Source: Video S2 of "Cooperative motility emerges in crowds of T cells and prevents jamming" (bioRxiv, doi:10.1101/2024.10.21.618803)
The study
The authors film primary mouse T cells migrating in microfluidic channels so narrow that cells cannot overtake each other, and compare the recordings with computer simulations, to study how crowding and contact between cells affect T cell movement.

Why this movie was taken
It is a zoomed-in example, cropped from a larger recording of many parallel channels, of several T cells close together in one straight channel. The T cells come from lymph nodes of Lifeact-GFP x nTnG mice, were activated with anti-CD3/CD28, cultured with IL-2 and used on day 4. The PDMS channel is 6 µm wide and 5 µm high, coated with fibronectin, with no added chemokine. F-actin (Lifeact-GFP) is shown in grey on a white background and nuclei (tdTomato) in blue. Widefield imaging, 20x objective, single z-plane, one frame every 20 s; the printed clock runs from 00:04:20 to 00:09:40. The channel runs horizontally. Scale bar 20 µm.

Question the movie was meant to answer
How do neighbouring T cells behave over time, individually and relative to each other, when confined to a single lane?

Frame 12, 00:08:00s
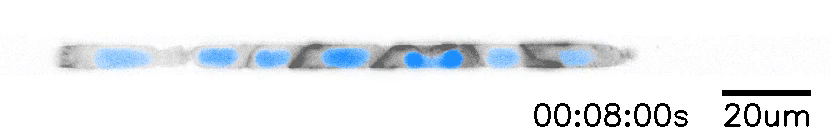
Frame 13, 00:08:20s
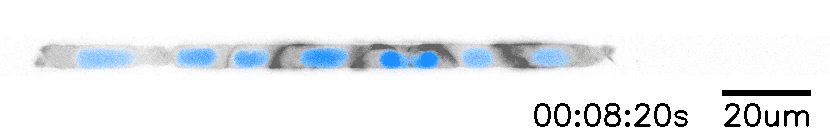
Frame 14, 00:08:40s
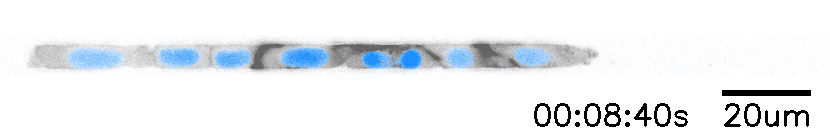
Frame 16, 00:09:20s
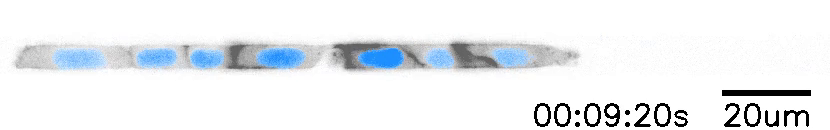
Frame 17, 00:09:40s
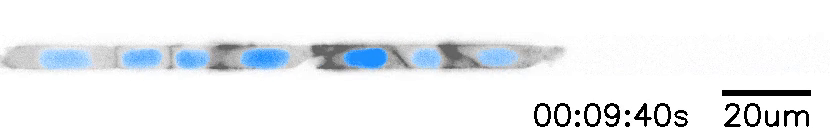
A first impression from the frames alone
The nuclear forward lobe appears to empty backward just before the fifth cell's front collapses and resets. Seen: the forward lobe grows until the two lobes are similar by 00:08:00-00:08:20, shrinks by 00:08:40, and becomes patchy at 00:09:00 as the rear lobe enlarges. By 00:09:20 there is one compact nucleus, the cell's front has drawn back and a gap has opened; by 00:09:40 the front advances again. From 00:09:00 to 00:09:20 the nucleus's forward edge stays nearly still while its rear edge moves forward. Inference: nuclear contents may first flow backward, against the direction of travel, and then the rear lobe may come forward through the relaxed waist. The nucleus could thus report a change in internal pressure or cortical tension that also switches the front off and on. The sequence suggests a whole-cell reset rather than an isolated nuclear squeeze.

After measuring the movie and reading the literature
A T cell nucleus retreats, later gets through
In a straight channel with no physical narrowing, one crawling T cell's nucleus pushed a lobe forward past a waist and drew it back as the cell's front let go of its neighbour; about six to seven minutes later the same nucleus formed two lobes again and appeared to pass forward.

This rests on one cell. Raw nuclear intensity, a tension or myosin marker and faster sampling are unavailable, so cause is untested.

The fifth cell of this T cell train spends most of the movie with its nucleus drawn into two lobes joined by a thin bridge beside an actin-dense arch, though the channel is straight. The first reader saw the forward lobe empty backward just before the cell's front collapsed.

The event is in the pixels. Forward-lobe signal grows from 17 to 84 units over frames 4-13, then falls to 71 and 31, while the rear lobe goes from 76 through 74 to 98. Nuclei 1-4 stay steady. The visible total dips 19% and nucleus 6 also dims, so strict transfer is unproven and some patchiness may be defocus or flattening. In the channel the nucleus mostly stalls; it retracts relative to its cell and neighbours.

Two parts of the interpretation change. First, the order: lower-side front actin weakens in the same frame as the lobe, and the leading nucleus slows from 13.5 to 4.0 µm/min in that step. The nucleus does not clearly lead. Second, the rear lobe probably did not come through the waist. In the parent recording, Video S1, the gap to the rear neighbour's nucleus is unchanged while the gap to the front neighbour nearly doubles.

Video S1 adds a comparison. Six to seven minutes after the withdrawal, the same nucleus completes a second lobing episode. This time the forward lobe brightens, the rear one fades and no gap opens in front. Front actin in the lower half drops 96→60→52 at the withdrawal and stays 84-102 throughout the second episode. That is one event against one, with position shifts close to the pixel step, and the rear gap does not stay widened.

Results against a nuclear switch: two other gaps in the train opened without visible nuclear lobing. Against lobing as simple fast travel: three later fast runs kept a compact nucleus. No independent cell repeats the withdrawal; the bilobed nucleus of Video S3 never resolves.

Best reading (inference, 0.6): an aborted passage through a self-made waist, released as the front lets go and the train slows.

The paper prints the lobed and compact stages in Fig. 1e without comment; Figs 2-4 plot speeds, distances and tracks, not nuclear shape. The nearest opened work is nuclear recoil in tumour cells leaving pores, with front-to-central actin exchange in dendritic cells. A related T cell paper could not be read. What remains new is a returned and a completed passage by one nucleus: a lead, not a mechanism.

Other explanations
1. The rear lobe then came forward through a relaxed waist (first reader's second step). For: forward edge fixed while the rear edge advances in frames 15-16. Against: the whole train is advancing and the gap to nucleus 6 is unchanged in S1. 0.15.
2. Defocus or flattening of the forward lobe. For: 19% dip in total, nucleus 6 also dims. Against: nuclei 1-4 steady; rear lobe gains saturated pixels 154→182→295; compact afterwards. 0.15 as full explanation; it may add to the patchiness.
3. Nuclear release switches the front off. Against: front actin weakens in the same frame and the train slows at 13→14; episode 2 resolved with no front loss; two other gaps in this train (behind cell 5, S1 frames 66-75; between cells 6 and 7, about 76-78) opened without visible nuclear lobing (coarse pixels). 0.05.
4. Train slowing drives both nucleus and front independently. For: the slowdown coincides. It is a version of the main reading that 20 s sampling cannot separate; included in its 0.6.
5. Mitosis: lobes rejoin both times; rejected. Other causes: 0.05.
Fast travel alone does not make lobes: the nucleus stays compact in S1 runs at about frames 60-65, 79-85 and 99-106.

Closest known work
Nearest opened: PMC6627020, HT1080 tumour nuclei deform in pores and recoil forward on exit with speed peaks. Same: deformation and recoil tied to speed. Differs: external pore, tumour cells, forward recoil.
PMC12307229 (opened): dendritic cells; lamellipodium retraction accompanied by more central F-actin; front and central pools anticorrelated. Same: front-to-body actin coupling. Differs: no two-lobed nuclear withdrawal in passages read. It cites Shen et al. 2025 (Sci Immunol) on a central actin pool in T cells, which I could not find to read: a possible prior report.
PMC9090490 (opened): T cell run-and-stop with shape oscillations; no nuclear measurement in passages read.
PMC3777879 (opened): activated T cells need myosin IIA to complete nuclear passage through endothelium.
PMC10309577 (opened): permanent neutrophil lobes and speed.
PMC10557721 (opened): T cell septins; nothing matching in passages read.
Not opened: PMC4796365, PMC11338266 (abstracts).
Left as new: one nucleus withdrawn, then passing, at a waist in a straight channel, differing in front actin (n = 1 each).

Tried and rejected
Global focus or lamp drop (nuclei 1-4 steady). Mitosis (lobes rejoin). Nucleus emptying before any front change (same frame). Lobing as an obligatory part of fast travel (three compact fast runs). Independent repeat in S3 (lasting two lobes, clipped, no release). Automatic peak tracking in S1 drifted onto neighbours; segment edges used instead. A third lobing episode of cell 5 was looked for in S1 frames 66-127 and not seen at that resolution.

